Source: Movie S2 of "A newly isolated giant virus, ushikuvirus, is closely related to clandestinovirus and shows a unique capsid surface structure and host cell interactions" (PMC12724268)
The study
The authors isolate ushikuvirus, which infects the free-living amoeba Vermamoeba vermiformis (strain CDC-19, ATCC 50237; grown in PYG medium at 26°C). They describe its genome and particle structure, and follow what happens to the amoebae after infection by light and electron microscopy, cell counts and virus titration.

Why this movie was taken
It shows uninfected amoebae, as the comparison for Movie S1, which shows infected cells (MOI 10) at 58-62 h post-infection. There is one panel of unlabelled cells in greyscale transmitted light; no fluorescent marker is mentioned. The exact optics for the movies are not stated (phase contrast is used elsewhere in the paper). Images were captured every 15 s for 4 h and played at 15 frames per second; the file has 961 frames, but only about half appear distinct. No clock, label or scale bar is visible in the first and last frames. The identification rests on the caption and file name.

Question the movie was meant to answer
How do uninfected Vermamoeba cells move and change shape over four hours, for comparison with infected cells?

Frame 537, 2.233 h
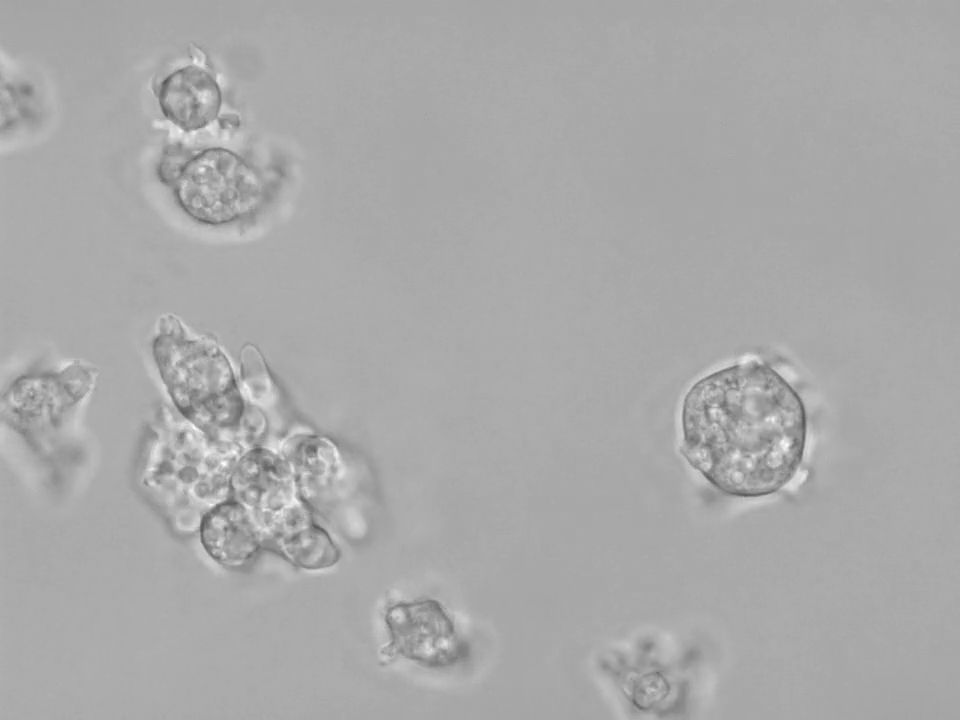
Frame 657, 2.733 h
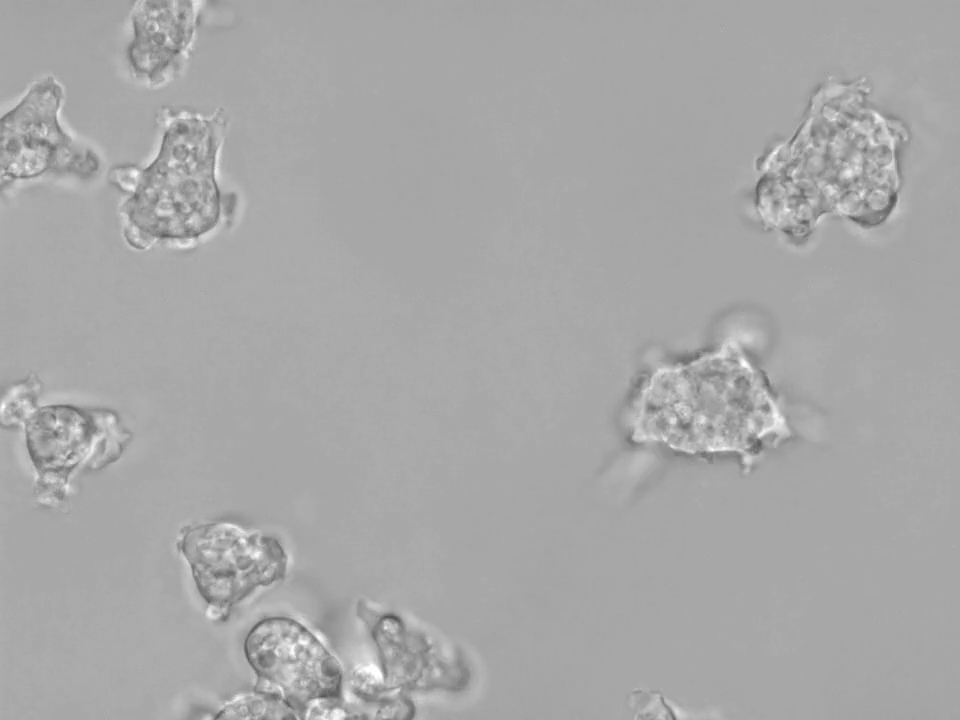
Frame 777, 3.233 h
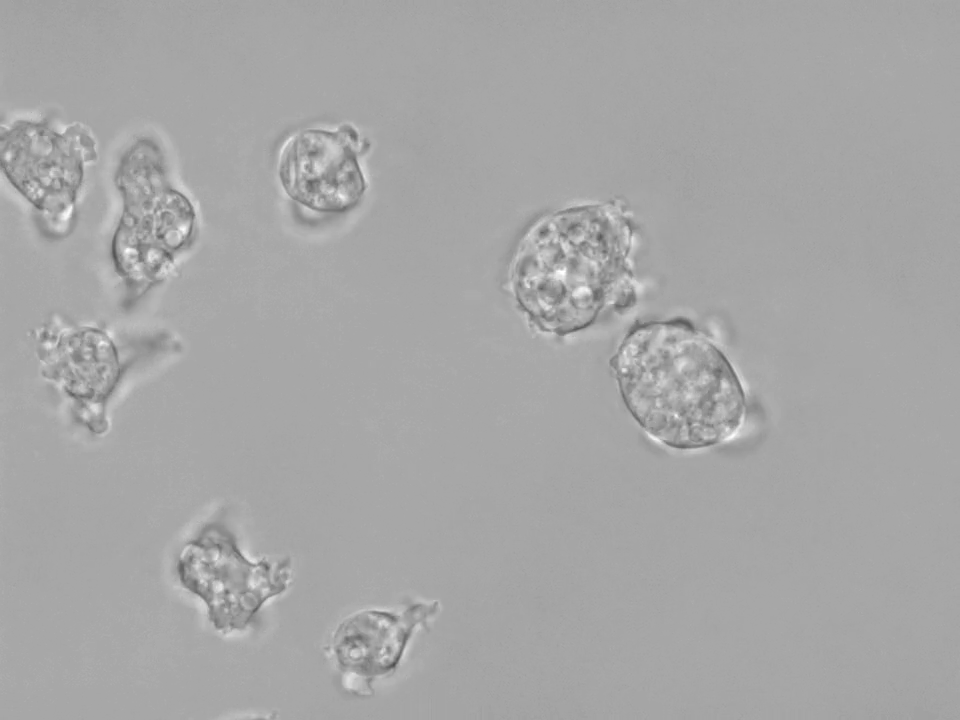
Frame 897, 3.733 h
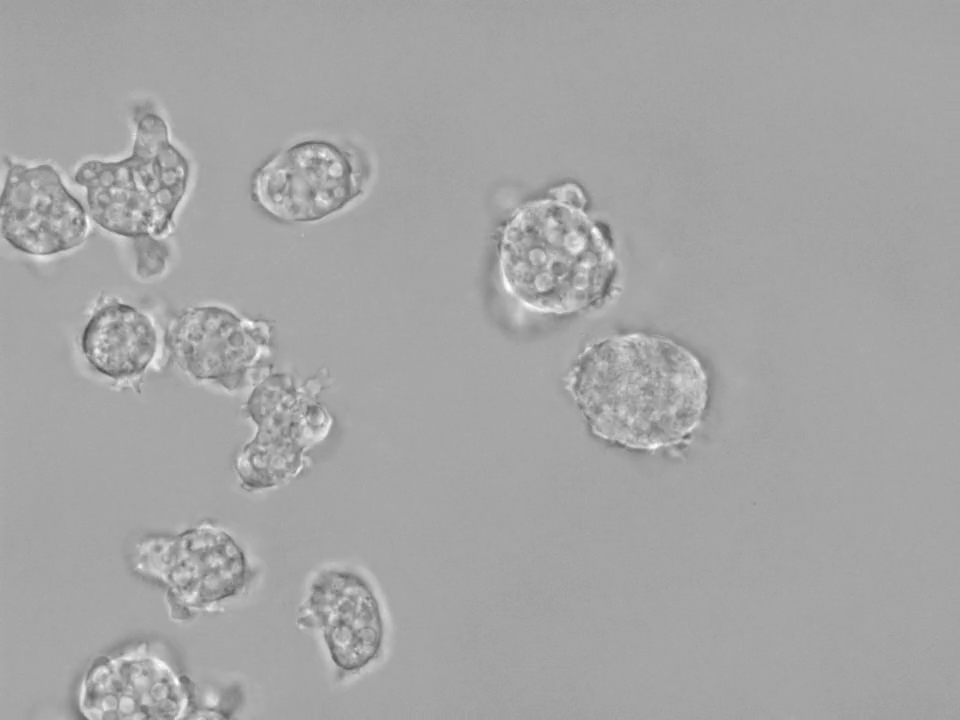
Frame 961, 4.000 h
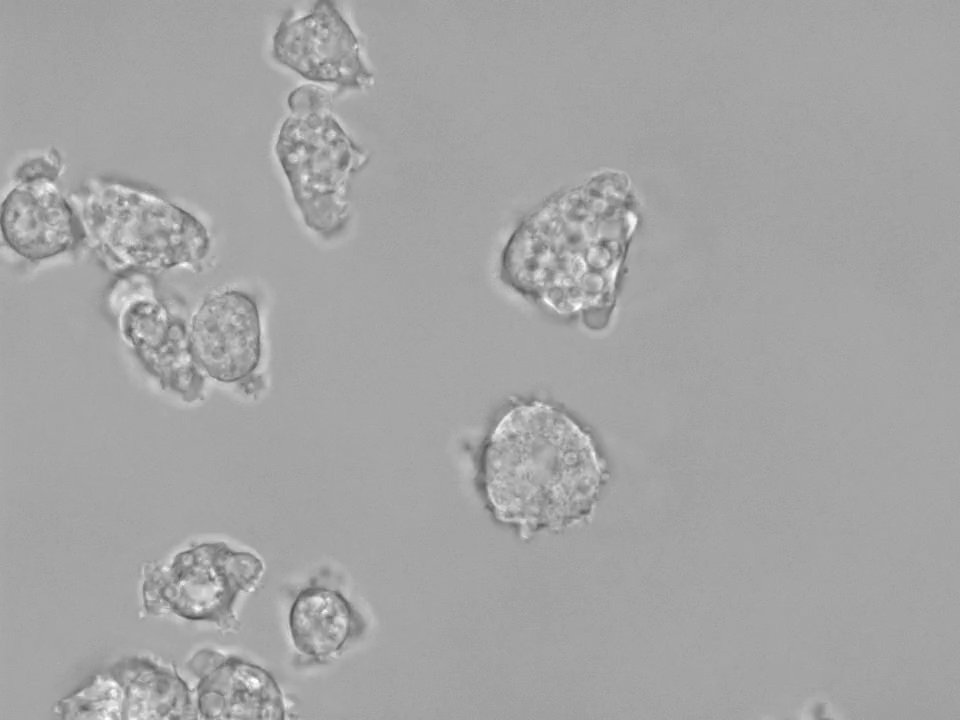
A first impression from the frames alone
Ruffled, stalked clear lobes around a round, stationary body: possible drinking ruffles rather than failed locomotion. Seen: at 2.733-2.742 h this cell keeps a rounded granular body while three wrinkled clear lobes stand out on narrow necks in different directions; at 2.854 h knobbed lobes remain, and at 3.200-3.233 h ragged fans appear on a nearby cell that is probably the same one. Little granular cytoplasm enters them, unlike a locomotory pseudopod. Known: axenically grown Dictyostelium feeds by macropinocytosis through actin ruffles, and this activity competes with migration. Inference: in cell-free PYG, many of the multidirectional projections the notes read as competing crawling fronts could be fluid-uptake structures, which would also explain why few cells are slug-shaped and why vacuoles are plentiful. No cup closure or vacuole formation was resolved.

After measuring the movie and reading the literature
Uninfected amoebae wave clear, sometimes cup-tipped lobes
Uninfected Vermamoeba amoebae in nutrient broth keep pushing out short-lived lobes, some pale and shaped like open cups, but several fill with cell contents and no gulp of liquid is seen, so the movie cannot show whether they are for drinking.

What could not be tested comes first: whether any lobe takes in fluid. There is no tracer, no drug, no broth-free control, and kept frames are 30 s apart. Function is therefore inference.

What is seen is real. The named cell keeps a round, vacuole-filled body and puts out pale, narrow-necked, wrinkled lobes in several directions, three at frames 655-661 and two at 685-689. At five moments lobe ends look horned, looped or ring-like (659, 661, 709-711, 725-727, 743). Projections are general in this movie: 35 of 35 measured tracks show at least three at some time, 23 of 35 often. But these counts include any rim projection. Of three other tracks drawn at random, two had pale lobes and one mostly granule-filled arms.

Two parts of the description fail. The cell is not stationary; its 10-minute displacement is slightly above the median (28.6 against 23.7 px). And 4 of 8 lobes I followed filled with cytoplasm and joined the body.

Do lobes steer? The body shifts toward the lobes in the next half minute (29 of 34 tracks above their own null), but not from 1 to 2 minutes (20 of 34, p=0.13) or 2 to 4 minutes (16 of 28, p=0.70). So the short effect is lobe filling, or the segmentation counting a lobe as body. It does not show crawling, and I withdraw that reading. Equally, cells with more lobe area do not move less (negative in only 12 of 34 tracks), so the proposed conflict between drinking and moving is not supported.

For drinking: growth in broth, cup-like ends, and two sequences in one cell where a pocket might become a vacuole (733-737; 743-753). Lobe numbers and lifetimes are of the order reported for Dictyostelium cups, though 38% of lobes last one sample. Against: no closure was resolved in any cell, focus shifts, existing vacuoles enter lobes, and in another cell a deep notch opened out without a resolved closure (135-151). Abundant vacuoles are no help, since infected cells with few lobes also have them.

Infected cells show fewer projections (often in 4 of 22 tracks), which fits the rounding the paper reports.

The paper describes globular shape and pseudopods and shows such cells, but I found nothing on lobe function. The nearest opened paper is a review of macropinocytosis covering its conflict with migration in Dictyostelium. Only a possible extension to Vermamoeba remains. Ordinary exploratory lobes are the more likely reading.

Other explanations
1. A substantial minority are macropinocytic cups or flaps: about 0.33. For: growth in PYG, ring and horned ends, 2 suggestive sequences in one cell (dark bright-rimmed hole at 743 then vacuoles in the same corner 745-753; slit-shaped clear vacuole under a flap 733-737), lobe numbers and lifetimes of the order of Dictyostelium PIP3 domains (2.71 per cell, 30-130 s), and lack of sustained steering. Against: 0 closures resolved; 4 of 8 followed lobes filled; existing vacuoles flow into lobes; in another cell a deep notch between two arms at 135-151 smoothed out without a resolved closure; 30-s sampling makes the lifetime match weak.
2. Blebbing or weak adhesion and stress: about 0.08. Against: wrinkled, horned shapes and 4 h of activity. For: lobes wave out of focus, and some are rounded.
3. Optical overlap, debris or focus: about 0.04. Against: lobes are attached and evolve continuously. Some ring-like ends could be focus effects.
Vacuole plenty does not discriminate: contractile and food vacuoles are rivals, and infected cells with few lobes also have vacuoles (TEM Figs 2 and 6).

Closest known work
Nearest: PMC6304743 (opened), a review of macropinocytosis: cups share machinery with pseudopods and, in growing Dictyostelium, high macropinocytosis inhibits migration. Passages found name Dictyostelium, Acanthamoeba, Entamoeba, Amoeba proteus and Chaos, not Vermamoeba. Left as new: only the possible extension to Vermamoeba, untested.
PMC7614961 (opened): Dictyostelium cup number, lifetime and closure, resolved with a PIP3 marker; here no marker and no closure.
PMC9116030 (opened): V. vermiformis elongated with anterior hyaline zone, bi- or multipodial on turning; supports the ordinary reading.
PMC7125106 (opened): CDC-19 grown in PYG and a cited 1990 description of an axenic strain; no uptake structures found there.
PMC4374526 (abstract only): NF1 loss allows axenic growth by raising fluid uptake.

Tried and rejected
My first report read the displacement result as steering over 1-4 min; separating later intervals showed no effect after the first minute, so that claim is withdrawn. First lobe segmentation missed the visible lobes at 661 and 685 and is not used; the replacement finds them. A tracking script returned nothing and was rerun. Backward control: lobe direction against the preceding 0.5 min gives -0.052 +/- 0.025, p=0.096 uninfected and -0.079 +/- 0.031, p=0.018 infected, a small opposite sign as expected if lobe and body are traded by growth or segmentation. Infected cells give a smaller 0-0.5 min effect (0.085 +/- 0.032, 15 of 18, p=0.0008) and none clear later. Lobe fraction versus 10-min displacement +0.097 +/- 0.086. Infected contrast is confounded by infection and rounding. No scale is given, so no micrometre values.

